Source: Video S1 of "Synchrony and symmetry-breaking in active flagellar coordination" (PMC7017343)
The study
The author compares how single-celled algae with 2, 4, 8 or 16 flagella coordinate them during swimming, using high-speed light microscopy of free-swimming cells and of cells held on micropipettes.

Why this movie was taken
It is one of the free-swimming recordings, in which flagella and cell body movement are followed together. It shows the green alga Tetraselmis subcordiformis, which has four flagella. No genetic change, drug or applied stimulus is mentioned for this recording. Single panel, greyscale transmitted-light image, no fluorescent markers. The printed clock runs from 0 to 5940 msec. The paper says imaging was at kilohertz rates, so the movie probably skips frames and single beats may not be resolved. The black scale bar has no length given. The cell can rotate and leave focus, so not all flagella are always visible.

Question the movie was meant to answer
How does the cell move over time, and what are its flagella doing as it moves?

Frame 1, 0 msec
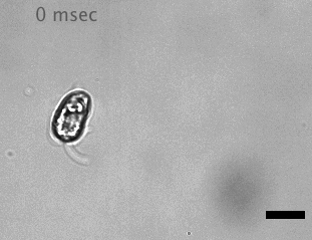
Tetraselmis subcordiformis is a single green algal cell that swims with four flagella rooted in a pit at its anterior end. In this genus the flagella carry scales and hairs, and the body sits in a rigid theca, so thrust and steering come from the flagella rather than from changes in body shape. Dynein motors slide the microtubule doublets of each axoneme to make the bends. In related algae, contractile fibres linking the basal bodies help set the phase between flagella, and quadriflagellates show distinct gaits, such as trotting, galloping or beating all four together. At this scale viscosity dominates, so a cell stops almost at once when its flagella stop. The recording therefore tests how changes in flagellar activity map onto swimming, turning and pausing without an applied stimulus.

At the start, the oval cell has curved flagella extending from its lower end, which is presumably anterior. The refractile, ring-like body near the opposite pole is probably the starch-sheathed pyrenoid, which would fit that orientation. Two parallel curved outlines could be two flagella or the edges of a bundle held close together; a faint projection beside the body may be another. Four separate flagella cannot be counted, and one frame cannot show whether they are beating or resting.

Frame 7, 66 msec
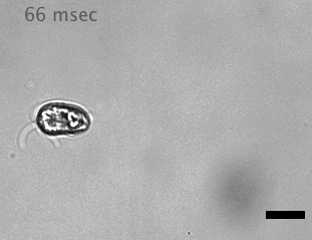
The cell is actively turning: its flagella are beating, and they swing the anterior end through roughly 70° in 66 msec while the body centre moves less than a fifth of a cell length. The turn never pauses, but it advances unevenly, at about 0.6 to 1.6° per msec from one image to the next. With inertia negligible, such steps are what separate flagellar strokes should give. The anterior leads away from the flank where the clearest flagella curve and trail, as expected if their strokes on that side push fluid backward and sideways more strongly than those opposite.

At least two flagella, or tight pairs, are now distinct. One arches out from the anterior and briefly tightens into a hook, while another bends back along the flank, so they are at different stages of the beat and not held as a single resting bundle. Unequal beat strength, timing or plane probably produces the torque. A faint outline arching from the anterior over the opposite shoulder hardly changes, and could be a further flagellum folded back there. The flagellar end remains in front as the cell shifts slightly, supporting the earlier orientation.

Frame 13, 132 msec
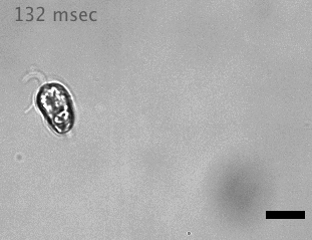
The cell keeps turning in the same direction, adding about 65° by 132 msec, while its centre advances only about a quarter of a body length, flagella first. Rotation still comes in uneven steps, fastest near 88–99 msec (about 1.5° per msec) and slowest in the last 11 msec (about 0.5). Because viscosity stops the body almost instantly, these steps probably follow the force of individual strokes, and one slow step does not show that the turn is ending.

The anterior flagellum repeatedly hooks and reopens, and the one along the outer flank alternately presses close and splays out, so beating continues throughout. Around 99–108 msec a faint flagellum also sweeps over the opposite shoulder, on the inside of the turn. That makes at least three flagella or tight pairs, so the inner side is not wholly inactive; unequal strokes or timing remain likely. Sampling is too sparse to give a beat frequency or gait, and a three-dimensional, helical path could also contribute to the apparent turn.

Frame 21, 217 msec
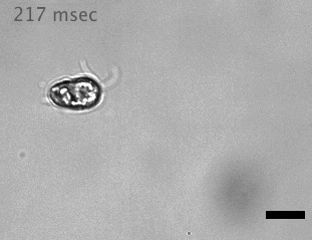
The cell keeps turning the same way, swinging its anterior end another 105–110° by 217 msec, so it has now completed about two-thirds of a circle. Rotation averages about 1.3° per msec between 132 and 165 msec and 1.2 afterwards, so the slow step at the end of the last interval was momentary and net flagellar torque is sustained. Within that average the body still advances in pulses, from about 0.5 to 2° per msec. The centre moves about half a body length, flagellar end first, along a tight arc, so the flagella are still producing thrust as well as torque.

The anterior flagellum opens and re-hooks, always bending toward the outer flank, while the outer-flank flagellum projects, draws close and projects again. A bias this persistent points to a sustained asymmetry in stroke strength, plane or phase, as opposed to a single steering kick. Changes in the body profile and pyrenoid view suggest slight rolling, so a tight helix seen nearly end-on remains possible. On the inner side a blurred strand lifts over the shoulder only near 154 and 187 msec, so activity there is occasional at most. The fourth flagellum and the gait stay unresolved.

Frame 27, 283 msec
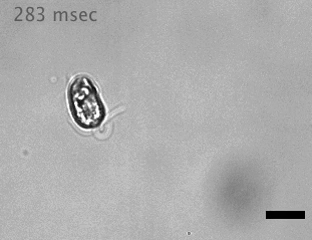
The cell is still circling in the same direction, swinging its anterior end about 75° more, so it has turned nearly nine-tenths of a circle by 283 msec. Its centre advances only about a quarter of a body length. Rotation stays near 1.1–1.2° per msec on average, with the same stroke-to-stroke unevenness, so the turning bias is lasting.

The anterior flagellum curls tightly, reopens and curls again, while the outer-flank flagellum alternates between lying close and projecting. At 273–283 msec the flank flagellum projects while the other stays curled, so the sampled postures are not fixed to each other. Skipped parts of the beat could cause this, so it does not prove a gait change.

A faint line arches from the pit over the inner anterior flank and barely moves. It probably belongs to a flagellum, or a pair, folded back along that side. Weaker thrust there would help explain the turn. A small bright tip at the posterior, visible since about 99 msec, turns with the body. It lies a full body length from the pit, whereas the extended flagella reach only about 0.8 of a body length, so it is more likely something fixed to the cell surface than a flagellar end.

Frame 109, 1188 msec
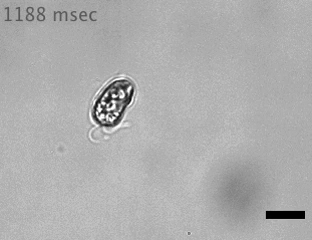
The cell is holding one steady circling state, so the turning bias persists instead of passing as a brief steering response. It has turned without a break or reversal since the start, closing its first circle at about 318 msec and taking about 285–300 msec for each one since. Its centre traces a loop about a third of a body length across. Over some 900 msec it has shifted only about 0.6 body length, so nearly all its thrust goes into circling.

The flagella still alternate between a hooked anterior posture and projection along the outer flank, with no pause or clear gait change. Their sweep is confined to the anterior and the outer side. On the inner side the arched line from the pit over the shoulder stays in place, and almost nothing beats beyond it. One-sided drive is therefore the likeliest source of the torque: the outer flagella row while one or more inner flagella are probably held folded back.

The notched flank of the body faces outward throughout, so the asymmetry belongs to particular flagella or their basal apparatus. The cell stays roughly in focus and side-on, which favours a nearly flat circle over the steep helix considered earlier. A nearby surface could contribute.

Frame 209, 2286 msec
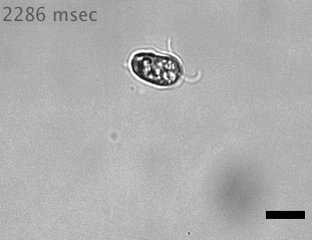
The cell is still locked into the same tight circling, with no escape into straight swimming. It turns in the same direction at about 275–300 msec per circle, around a loop well under half a body length wide, with the notched flank outward. This constancy over more than 2 s favours a standing asymmetry in flagellar drive, whether built in or physiologically maintained.

Within the turn, single strokes now show in the body's motion. Between about 2100 and 2180 msec the cell ratchets: it swings forward by some 15–17° as the outer flagellum straightens out from the flank, recoils about 2–6° as a hooked flagellum reappears ahead of the anterior, and repeats this roughly every 33 msec. That is the expected signature of a power stroke followed by a recovery stroke, and it ties the torque to the outer flagella. The true beat could be faster than 30 per second, because images 11 msec apart can alias it.

The line arched over the inner shoulder stays still through these strokes. At matched orientations the loop has shifted about 0.7 of a body length since 1188 msec, and a small free particle nearby drifted similarly. Fluid flow may therefore explain much of the earlier displacement too, leaving little net progress from swimming.

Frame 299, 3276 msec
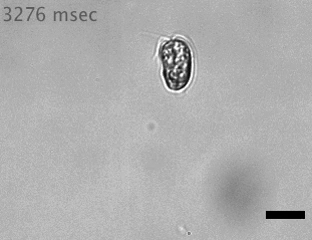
The cell is still in the same circling state after more than 3 s: same direction, notched flank outward, loop just under half a body length wide. The latest turn takes about 260 msec, compared with roughly 300 before, so net flagellar torque is probably slightly higher, within an unchanged turning bias. Faster beating or larger strokes could cause this, but the sampling cannot separate them.

The flagella still reach forward, hook, and project or lie back along the outer flank. Around 3055–3135 msec, double outlines hint that some projections are two flagella moving nearly together, although defocus or motion blur could double a single one. A faint line again borders the inner flank, consistent with a flagellum swept back there, but its activity is unproven.

At matched orientation, the cell has shifted about 0.6 body length and the free particle similarly, strengthening the case that fluid drift, not swimming, carries the loop along.

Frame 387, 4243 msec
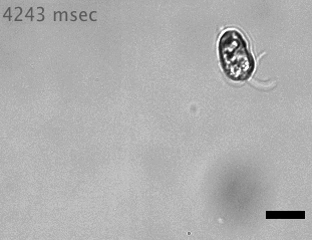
The cell is still locked in the same tight circling after more than 4 s, turning in the same direction with the notched flank outward. The faster turning seen last time, about 265–275 msec per circle, lasted several circles up to about 3700 msec. Turns then lengthened again to about 290 msec, so net flagellar torque drifts by some 10% without changing the turning state.

The outer flagella keep reaching forward, hooking and projecting. Rotation averages about 1.5° per msec near 4068–4101 msec, when a flagellum extends outward. It then alternates between nearly stopping and exceeding 2° per msec up to about 4134 msec, which again looks like power and recovery strokes felt by the body one at a time.

On the inner side, the line from the pit over the shoulder and down the flank remains in place while the outer flagella beat. This is probably a flagellum, or a pair, held folded back and nearly still, leaving drive from the outer side dominant. The small tip at the posterior, seen in earlier turns too, keeps turning with the body beyond the reach of an extended flagellum, so it does not by itself mark a swept-back one.

The loop has moved about two-thirds of a body length and the free particle slightly farther, so drift again explains the displacement.

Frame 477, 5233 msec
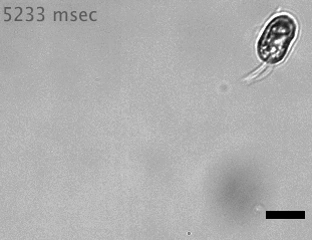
The cell has broken out of its circling and is backing away, posterior first, as its inner flagella come back into play. Until about 5124 msec it still turns as before, at about 1.3° per msec. From 5148 to 5170 msec the line folded over the inner shoulder lifts and straightens, and at 5181 msec doubled strands spread to both sides of the pit, enough to account for all four flagella. The folded line is therefore probably a flagellar pair held still during circling and now released.

Net rotation collapses to under 20° in the next 110 msec, but the body is not quiet: it rocks to and fro by as much as 27° between images. The strands beat as a group ahead of the anterior, swinging toward the inner flank (5203 msec), toward the outer flank (5225 msec), then lying forward and nearly parallel (5233 msec). The body meanwhile retreats roughly a fifth of its length beyond the particle's drift.

In Chlamydomonas, flagella can switch spontaneously to a calcium-dependent symmetric waveform that drives reverse swimming [PMC11621555]. A similar response is plausible here, but calcium is not reported and single beats are undersampled. The tip at the posterior stays in place while the flagella move, so it is not one of them. The cell can override its turning bias, which was therefore no permanent lock.

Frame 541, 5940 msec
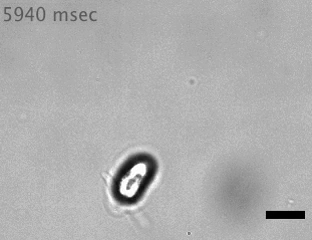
The cell leaves its backing state for a fast forward run, flagella first. Until about 5320 msec it hovers and rocks by up to 27° between images while its flagella beat ahead of the anterior. At about 5335 msec it reverses and within some 30 msec reaches 8–9 body lengths per second, where the circling cell made almost no net progress. Flagella now reach out on both sides of the pit, with another hooked in front (5368–5434 msec), so thrust is no longer one-sided and the body scarcely turns. In the octoflagellate Pyramimonas, too, a brief reverse shock can lead into a run [PMC7616082].

By 5652 msec the cell lies over two and a half body lengths along the way its anterior faced. It slows to about 2–3 body lengths per second near 5698 msec while swinging its anterior some 60°, then accelerates again to 6–8. The heading later swings back by about 30°.

The notched flank and the fixed posterior tip pass from one side of the body to the other between about 5412 and 5566 msec. That indicates rolling, probably along a helical path, which averages out a lateral thrust bias. The cell also leaves the focal plane, so the path has a depth component.

By 5940 msec one flagellum hooks along the flank while a faint pair reaches forward. A more balanced stroke has probably returned, though the gait is unresolved. Release from a nearby surface could also contribute; either way, a fixed flagellar defect is unlikely.

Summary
*Tetraselmis* swims by bending flagella rooted at its anterior end. Its body is stiff and viscosity dominates, so its path follows the balance of flagellar forces almost instantly. From 0 to about 5120 msec the cell circled flagella first in the same direction, making about 18 turns of 264–318 msec around a loop about a third of a body length wide, with the notched flank outward. Flagella kept hooking and projecting on the anterior and outer side, and the body at times ratcheted forward and recoiled with single strokes. On the inner side almost nothing beat: a line arched from the pit over the shoulder stayed in place, probably a flagellar pair folded back. One-sided drive probably made the torque. Most displacement matched the drift of a free particle. At 5148–5181 msec the folded line lifted, strands spread to both sides, net turning nearly stopped, and the cell rocked and backed up about a fifth of its length by about 5236 msec. It hovered until about 5320 msec, then ran forward at 8–9 body lengths per second with flagella out on both sides. It slowed and turned near 5700 msec, then ran again at 6–8, rolling and leaving focus by 5940 msec.

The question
The movie answers the question partly. It answers movement clearly: tight circling (0–5120 msec), brief backing (about 5140–5236), hovering (to about 5320), then a forward run (from about 5335). The kymograph agrees, with repeated body crossings early and one smooth pass near the end. For the flagella, it shows which side drives each state: outer flagella during circling, a forward-held group during backing, both sides during the run. Images 11 msec apart, overlap and defocus hide true beat frequency and phase, so the gait is unresolved. Four flagella are only probably accounted for, as doubled strands at 5181 msec.

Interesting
1. The cell held one turning bias for about 5 s, then left it without a stated stimulus. The inner flagella were released within about 30 msec of the end of turning, which favours a change in flagellar control. Trapping by a nearby surface could still contribute. I am confident of the switch but not its trigger. Comparing cells near and far from glass at several focal depths would help.

2. Some flagella appear to stay folded back and still while others on the same cell beat, suggesting that pairs can be controlled separately. Confidence is moderate: the inner side showed little beating for 5 s and the line lifted when turning stopped, but the number of flagella in it is unclear. The small tip at the posterior is not evidence for this, because it lies beyond flagellar reach and stays when the flagella move. Kilohertz recordings of pipette-held cells, or labelled flagella, could test it.

3. Backing, with flagella held forward, preceded the run. It resembles the calcium-dependent reverse swimming of *Chlamydomonas* [PMC11621555] and the shocks that can start runs in *Pyramimonas* [PMC7616082], and might reset flagellar coordination. Confidence in the backing is moderate to high, from one event; calcium's role is a guess. Many spontaneous switches could be recorded with external calcium lowered or channels blocked, alongside calcium imaging.

